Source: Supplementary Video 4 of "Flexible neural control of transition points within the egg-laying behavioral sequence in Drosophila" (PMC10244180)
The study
The authors film egg laying in female Drosophila melanogaster, and record, silence or activate neurons to test what controls the steps of the behaviour.

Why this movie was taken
PU neurons have cell bodies beside the posterior uterus and send axons to the abdominal neuromere. A living gravid female (PU-1>GCaMP6f; tdTomato) is mounted ventral side up, legs removed and thorax opened, for two-photon imaging at 10 Hz with simultaneous infrared video. c: coronal section through the abdominal nerve trunk (V ventral, D dorsal); green GCaMP6f, brighter when calcium rises; red tdTomato, anatomical marker; coloured outlines, four PU axons (two right, two left). a: their GCaMP6f ΔF/F0, in matching colours. d: posterior abdomen, side view; lines run from the dorsal-posterior edge of tergite T6 to the ovipositor (blue) and the posterior tip of the egg (magenta). b: these distances, normalised (T6:O, T6:E). Dashed line: current time. Clock above d, about 0 to 90 s; no scale bar.

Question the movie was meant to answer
Does calcium in PU neurons change with the position or movement of the egg and ovipositor, and if so when?

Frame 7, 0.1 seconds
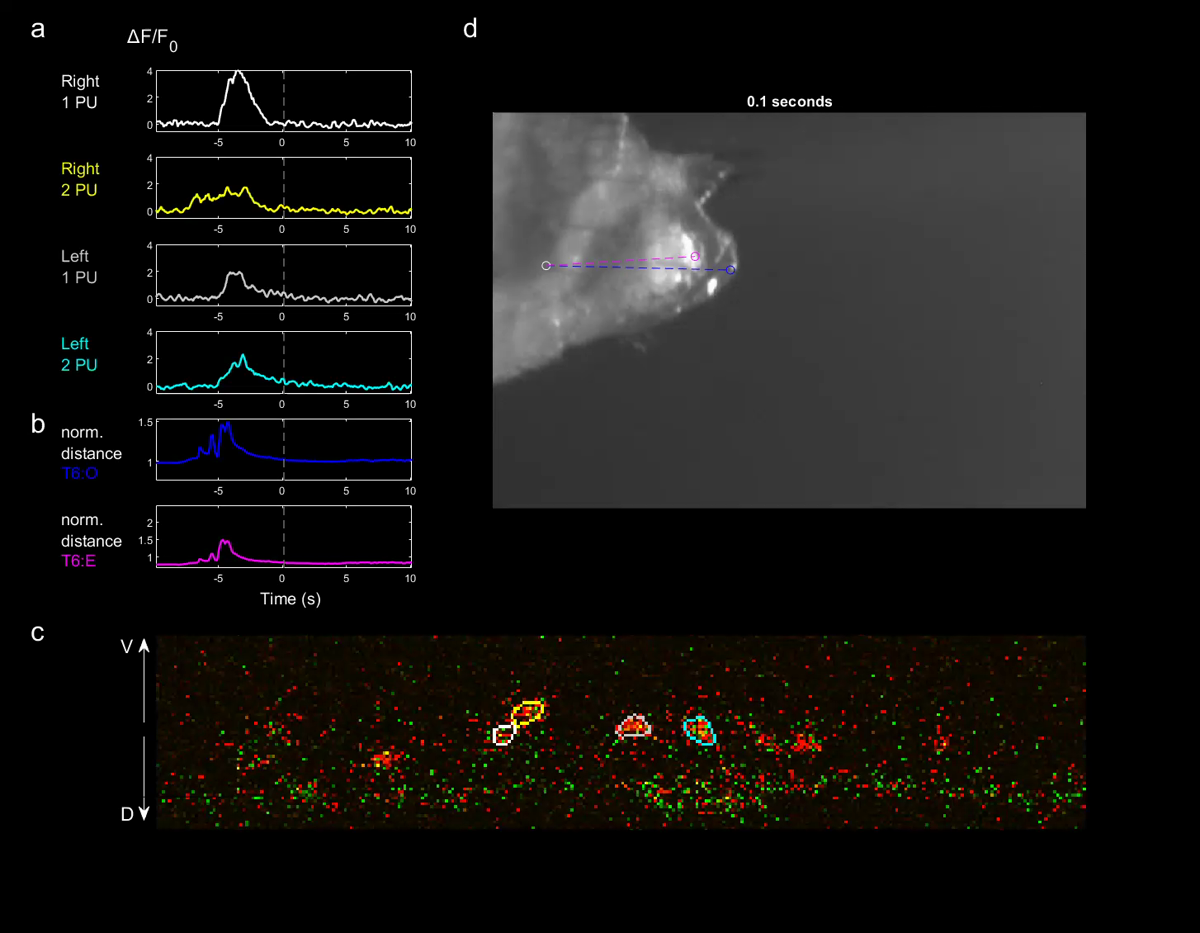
This gravid female is holding an egg in her uterus, a muscular chamber opening at the ovipositor, and the egg's posterior tip sits just inside the retracted ovipositor. In *Drosophila*, an ovulated egg is carried down the oviduct into the uterus, then expelled by coordinated contraction of uterine and body-wall muscle as the ovipositor extends. PU neurons, with cell bodies beside the posterior uterus, are well placed to sense its stretch or the egg's passage and report this through the nerve trunk to the abdominal neuromere. The recording asks whether their calcium follows egg and ovipositor position.

The system is now quiet after a push: both distances are near their resting values, and the four axons show tdTomato with little GCaMP6f signal, the left pair still trailing slightly above baseline. In the preceding seconds the traces record brief extensions that culminated about 4.5 s ago, when T6:O reached roughly 1.5 and the egg moved outward too, then slid back. All four axons fired calcium transients, strongest in Right 1 and earliest in Right 2, mostly peaking about a second after the largest displacement. Slow GCaMP6f kinetics could account for part of that lag, so timing alone cannot yet separate egg movement from ovipositor movement as the stimulus.

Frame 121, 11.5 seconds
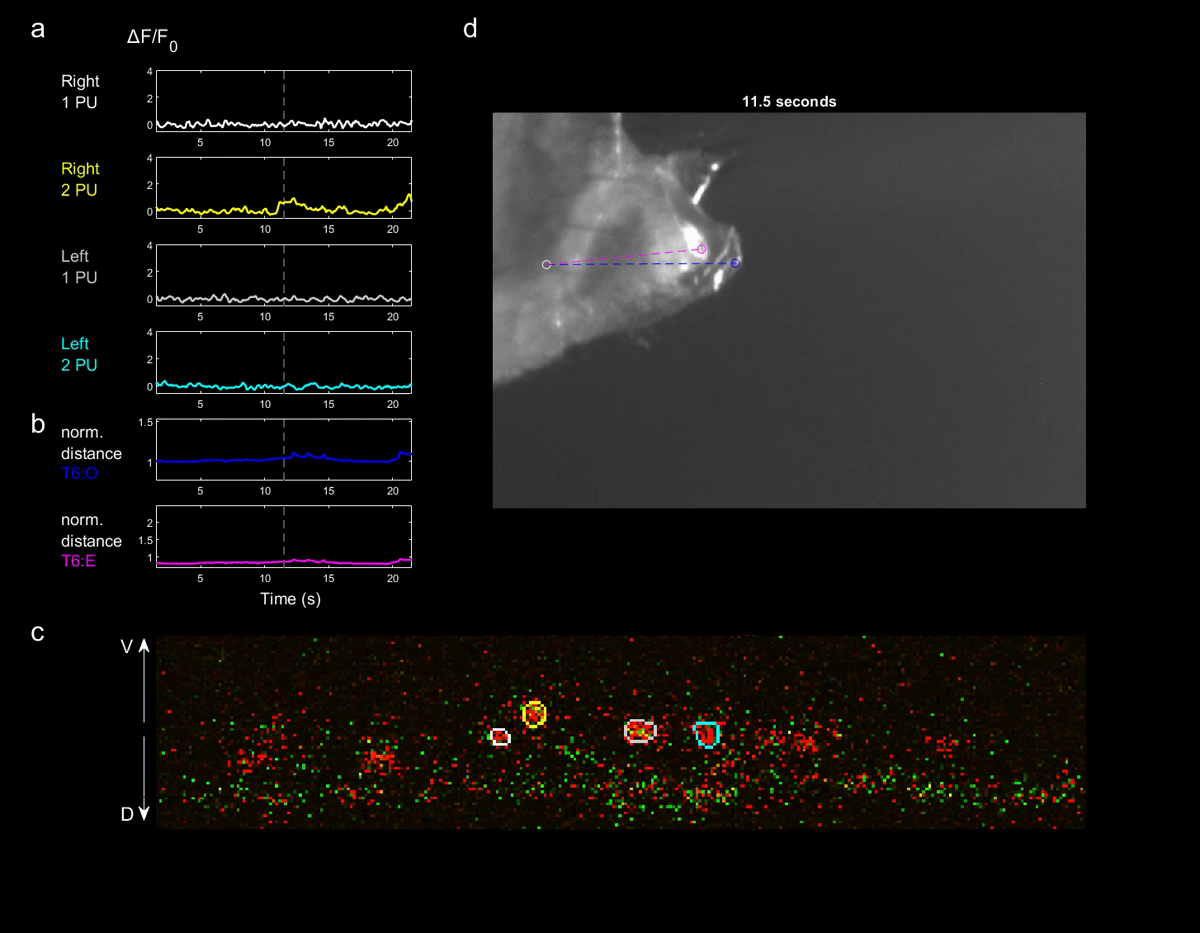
The female rests with the egg held in the uterus for about 11 s, then begins a much weaker push. Through the rest, T6:O stays close to 1, T6:E stays near its low resting value, and the left pair's residual calcium decays to baseline. A resident egg at this position therefore does not by itself keep calcium visibly raised in these four axons.

As the ovipositor and egg begin to edge outward, Right 2 alone responds: its GCaMP6f trace steps up at about 11 s to roughly 0.6–0.7 ΔF/F0, while the other three stay flat. T6:O has risen by only around 5%. Right 2 also led the earlier, larger episode, so it probably has a lower threshold, perhaps because its endings lie where the uterine wall first deforms. Graded recruitment of PU neurons with displacement would fit. Egg and ovipositor still move together, so local uterine contraction, egg pressure or ovipositor extension could each be the trigger.

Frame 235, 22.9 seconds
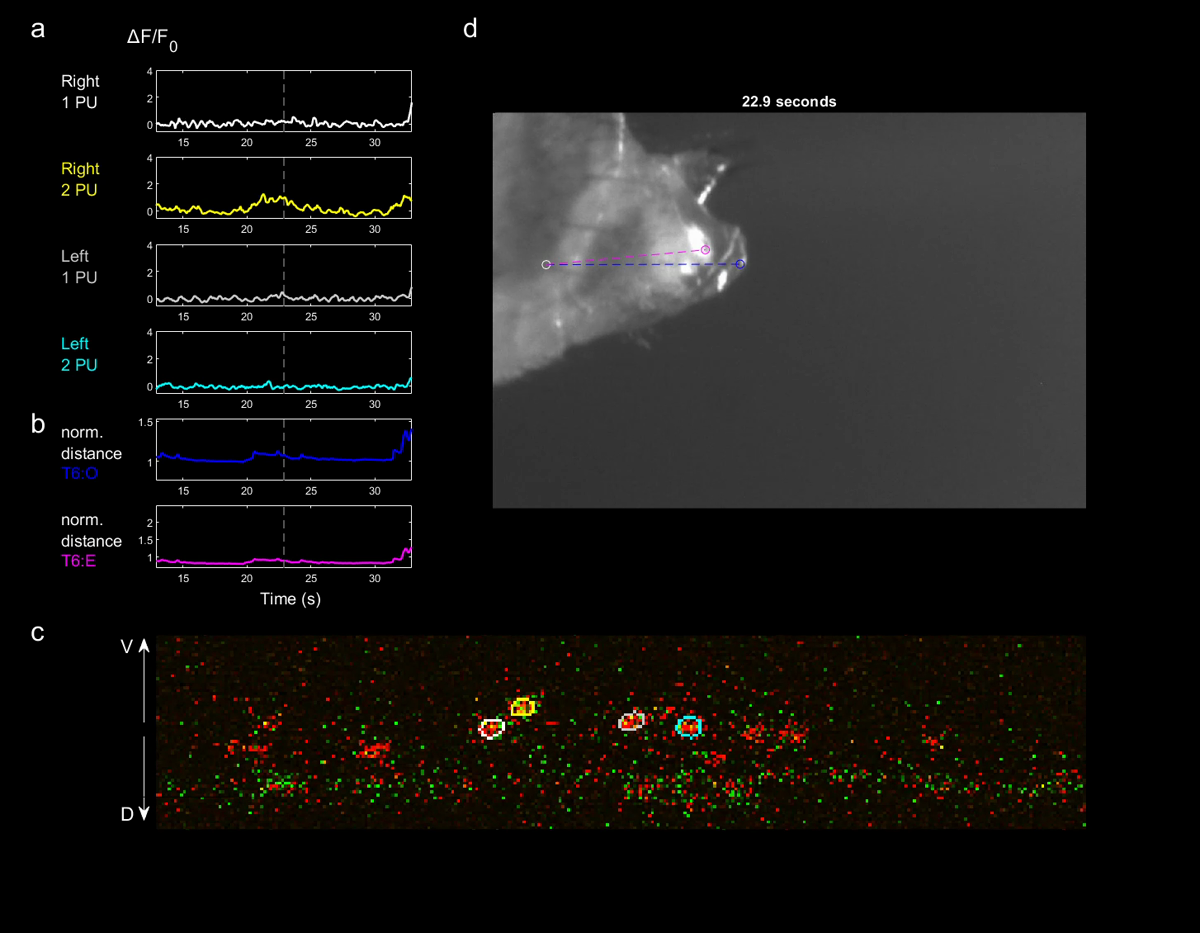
The female finishes one weak push, relaxes, and makes a second, with Right 2 again the only axon that clearly responds. The first push consists of two outward nudges of similar size, at about 12.3 and 13.4 s, each taking T6:O to about 1.1. Right 2 peaks near 0.9 ΔF/F0 with the first nudge but is nearly back at baseline during the second, and apart from a small bump near 16 s it stays low while T6:O drifts back to 1 with the egg still in the uterus. From about 20 s the ovipositor and egg edge outward again, and Right 2 climbs to about 1.2 ΔF/F0 near 21.3 s. It is still near 1 now, with the push partly held; the other three axons stay within or close to their noise.

This repeat makes a chance spontaneous event less likely and strengthens the case that Right 2 has a lower threshold. Two nudges of equal size with different calcium show, however, that displacement alone does not set its response. Adaptation could explain that, or the second nudge may have loaded the posterior uterus less. Right 2 rises together with the second push, not clearly before it. The egg and ovipositor remain too closely coupled to separate as stimuli.

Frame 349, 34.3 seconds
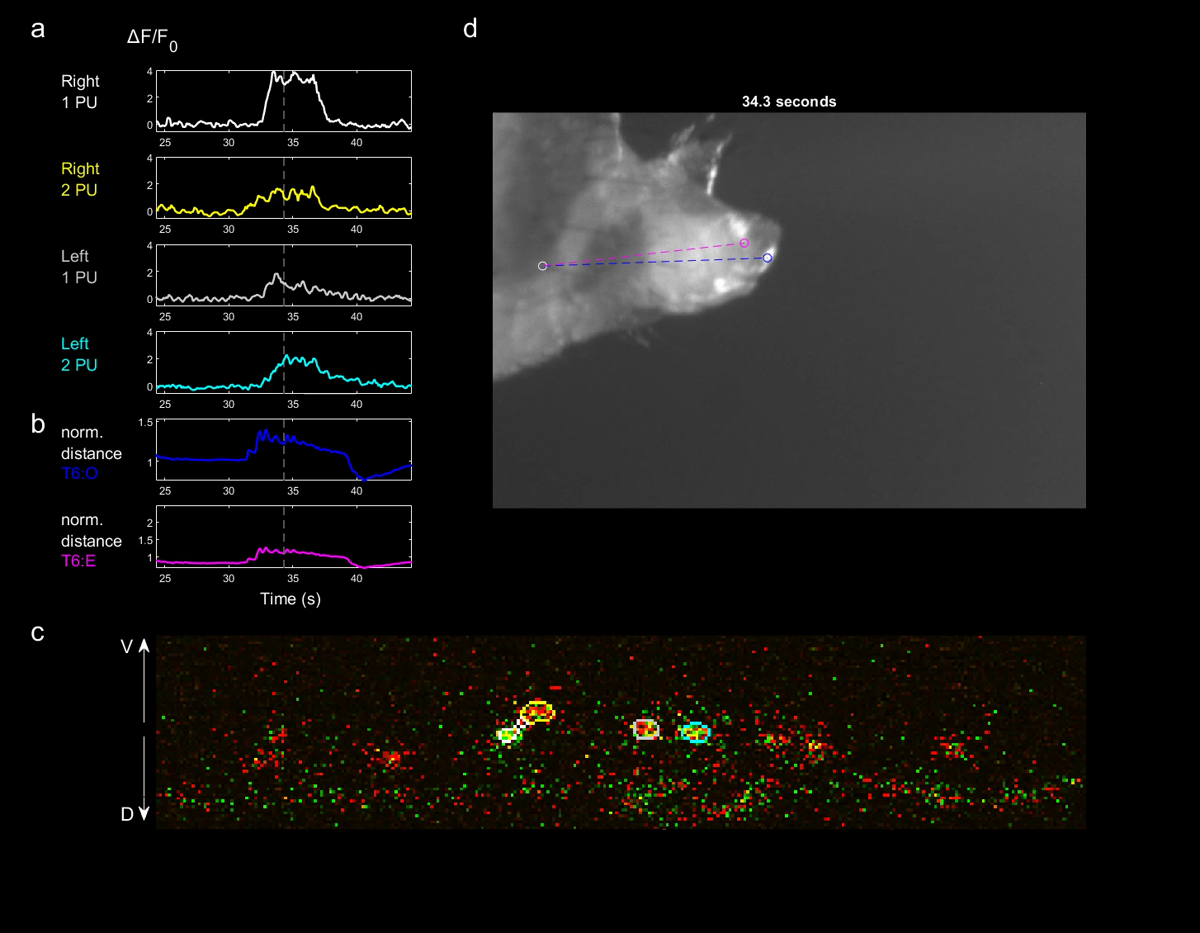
After letting the weak push subside and resting for about 6 s, the female makes a strong push that recruits all four PU axons. During the rest Right 2 returns to baseline with the egg still inside, again showing that occupancy alone is not enough. From about 31 s Right 2 rises first, roughly as T6:O starts outward. The other three follow only once T6:O has jumped to nearly 1.4 at about 32.3 s, when the egg has moved outward too. This supports graded recruitment with Right 2 having the lowest threshold.

The push is now partly held with the egg still inside. Right 1 peaks near 4 ΔF/F0 and remains above 3, Left 2 is still climbing, and Left 1 is already declining. GCaMP6f brightens within axons still marked by tdTomato, so axon movement is an unlikely cause. The different time courses probably reflect where each neuron's endings are stretched, or how quickly each adapts. Ovipositor and egg still move together, so the direct stimulus remains unresolved.

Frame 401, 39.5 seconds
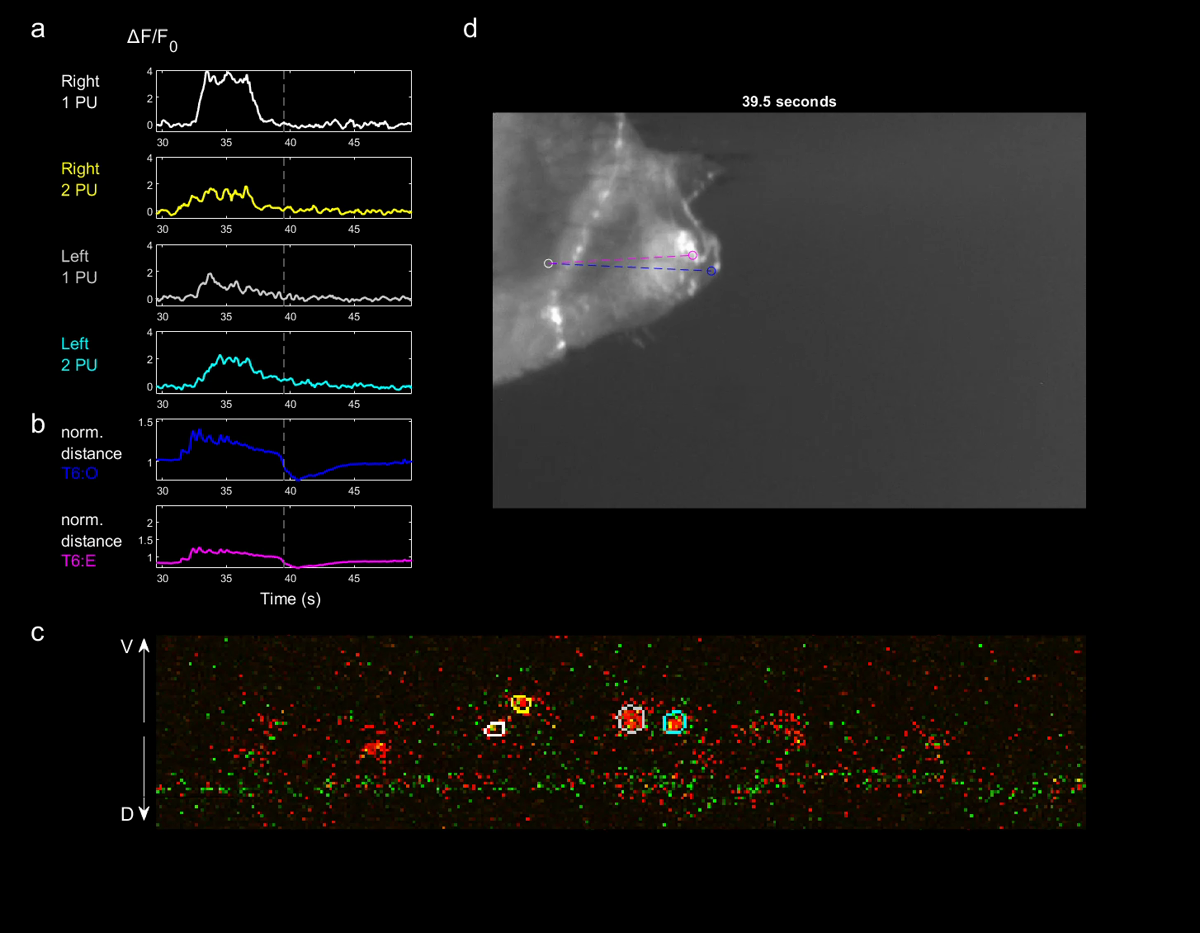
The female gives up the strong push and pulls the egg back, but most PU activity ends before the ovipositor and egg fully retract. The extension has already sagged from nearly 1.4 to about 1.2 while Right 1 holds a plateau above 3 ΔF/F0. From about 36.7 s Right 1 falls, reaching near baseline by 38 s. Right 2 drops at almost the same time, and Left 2 halves within about 0.6 s before its remaining signal decays slowly; Left 1, already low, fades gradually. As they fall, the ovipositor tip changes shape and draws in slightly, yet T6:O is still about 1.1-1.2. Only after about 39 s do ovipositor and egg slide in quickly, taking T6:O below 1.

Displacement alone therefore does not set calcium: Right 2 is nearly quiet at an extension similar to the one that excited it during the earlier weak pushes. The drop shared by three axons suggests that uterine or body-wall muscle relaxed, unloading the endings before passive recoil; adaptation is possible, though it less easily explains abrupt, simultaneous falls. The rapid retraction evokes no new transient, so movement of either structure is not sufficient, and outward strain or tension is probably the relevant stimulus.

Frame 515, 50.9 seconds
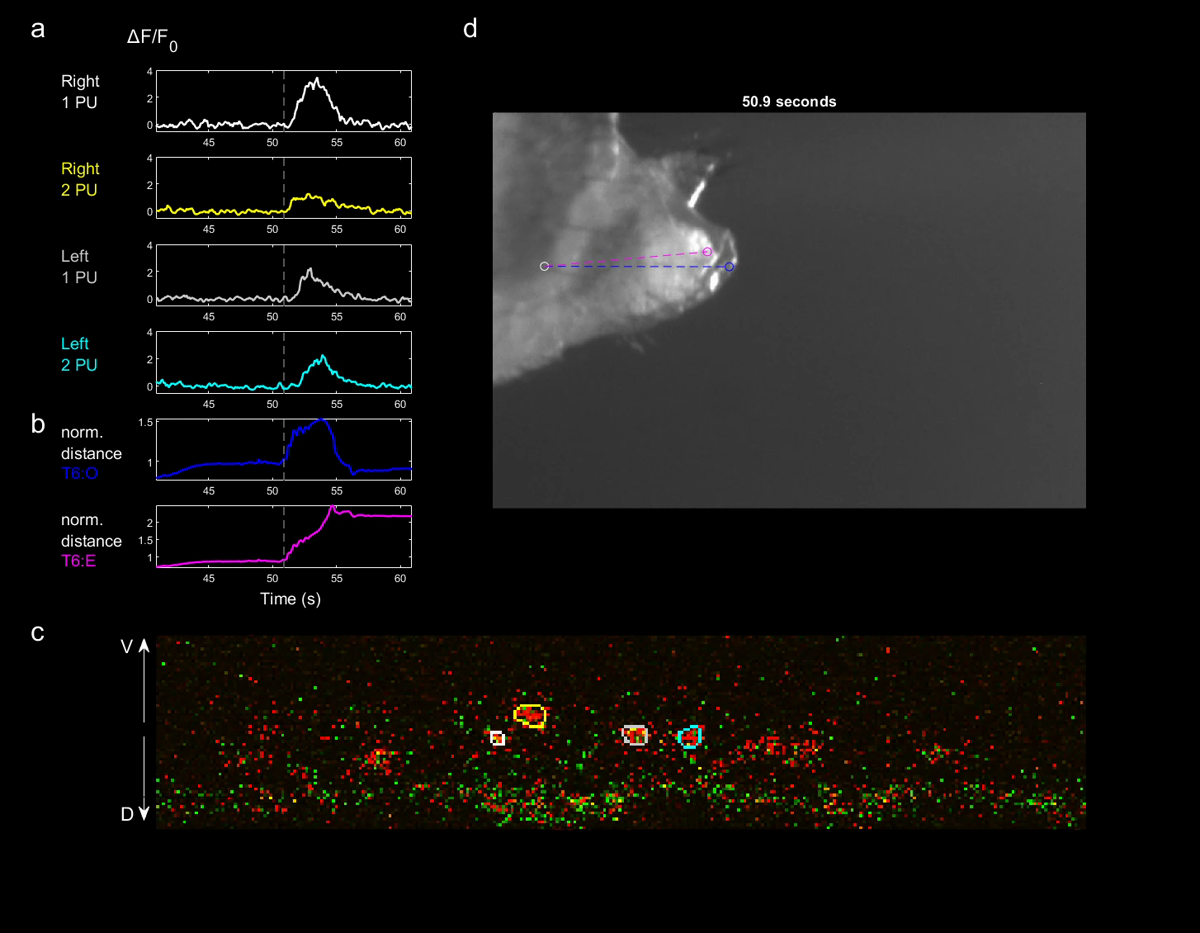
The female over-retracts after the failed push, then lets her terminalia drift back to rest with the egg still inside, and none of the four PU axons responds. T6:O bottoms out near 0.8 at about 40.5 s, recovers to about 1 over the next 4-5 s and holds there. The egg follows the same course, and the left pair's residual calcium fades to baseline.

This refines the earlier idea of outward strain. A rise of about 0.2 from the retracted state leaves Right 2 silent, although about 0.05 above rest excited it before. Right 2 therefore probably needs tension beyond that of the resting, egg-filled uterus. The slow return may be elastic recovery or muscle relaxation, which would not load its endings. Sensitivity to rate is an alternative, since this drift is gradual.

At 50.9 s ovipositor and egg are just starting outward again while all four axons remain at baseline, as expected if Right 2 responds to the push and does not precede it.

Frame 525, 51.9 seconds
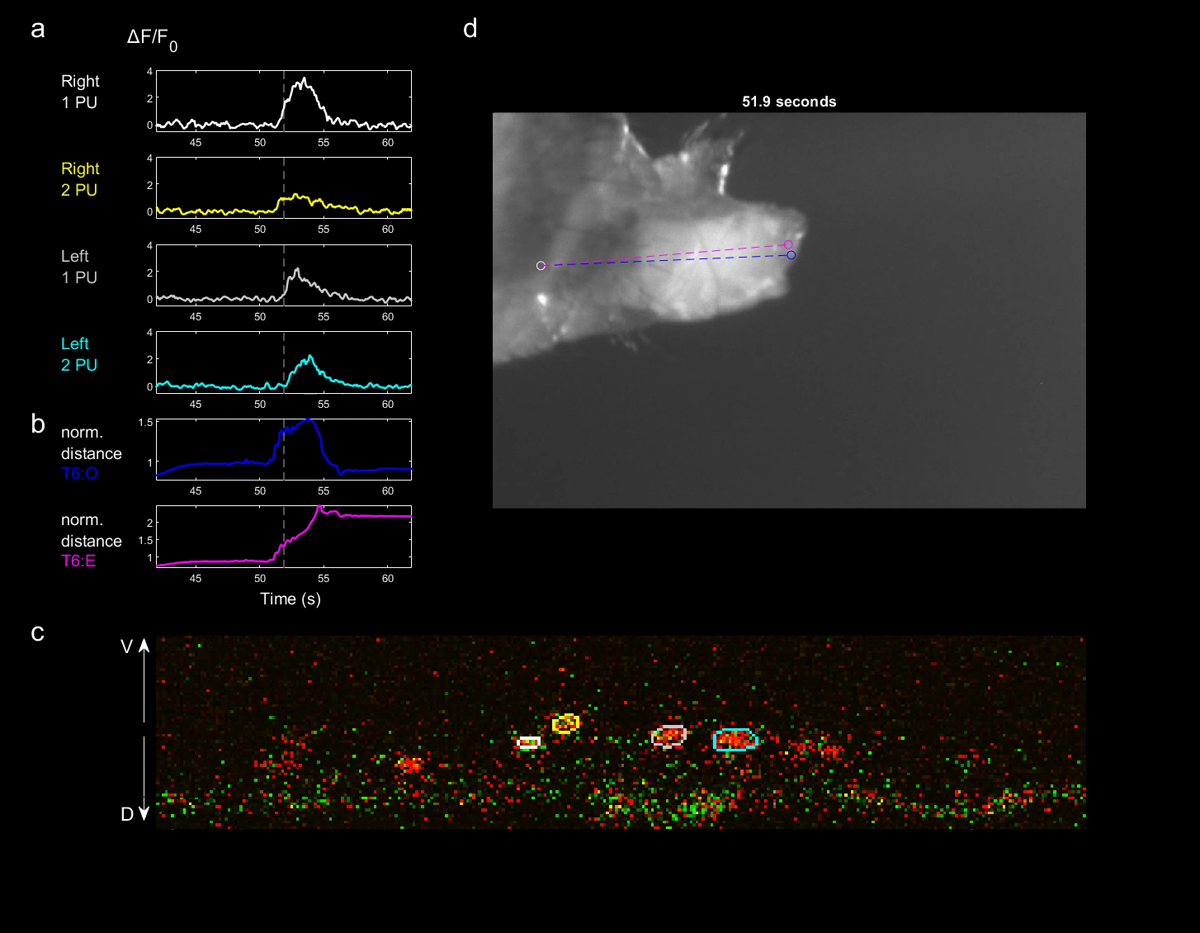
The female launches a fast, strong push, and the egg now starts to advance through the ovipositor instead of only travelling with it. Most of the extension is over within about 0.6 s, taking T6:O from about 1 to nearly 1.4. The ovipositor then barely gains ground while the egg keeps moving, T6:E reaches about 1.4, and the gap between their tips almost closes. Uterine muscle is probably squeezing the egg toward the opening while body-wall muscle holds the ovipositor out.

Right 2 leads again, reaching about 0.9 ΔF/F0 shortly after movement begins, so its calcium follows the outward push and does not visibly precede it. Right 1 starts at about 51.6 s, as the extension nears its plateau, and climbs so steeply that it has already overtaken Right 2. Left 1 is only just leaving baseline, and Left 2 is still within noise. This repeats the recruitment order expected from different thresholds. The later axons are joining as the egg presses into the outlet, so egg pressure could contribute, but high wall tension from the full extension could explain it equally well.

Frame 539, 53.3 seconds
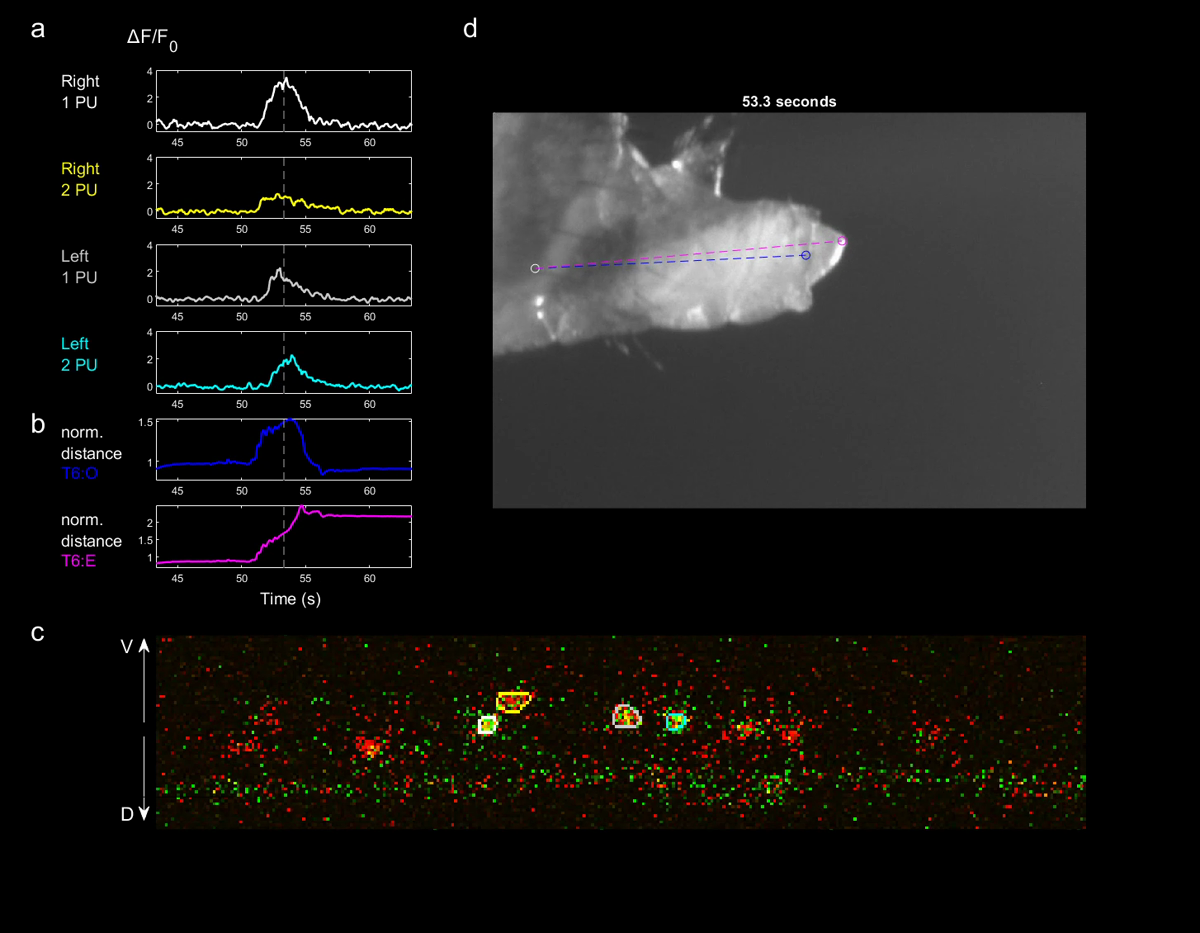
The female is pushing the egg out: its smooth posterior end emerges through the ovipositor and now stands clearly beyond the tip. While T6:O creeps from about 1.4 to nearly 1.5, T6:E climbs steadily to about 1.7, so the egg is sliding through a nearly stationary outlet. Uterine muscle is probably driving it, with the ovipositor held extended and its opening stretched around the widening egg.

All four PU axons are now active, but their calcium does not simply follow the egg. Right 1 rises to about 3 ΔF/F0 and Left 2 is still climbing, while Right 2 stays near 1 and Left 1 falls after peaking at about 2 near 53 s. Left 1 also declined early in the failed push, which points to adaptation or a consistent local strain pattern. That push drove Right 1 even higher without the egg emerging, so expulsion is not required for strong activity. Strain in the uterus or outlet still fits better than egg position alone.

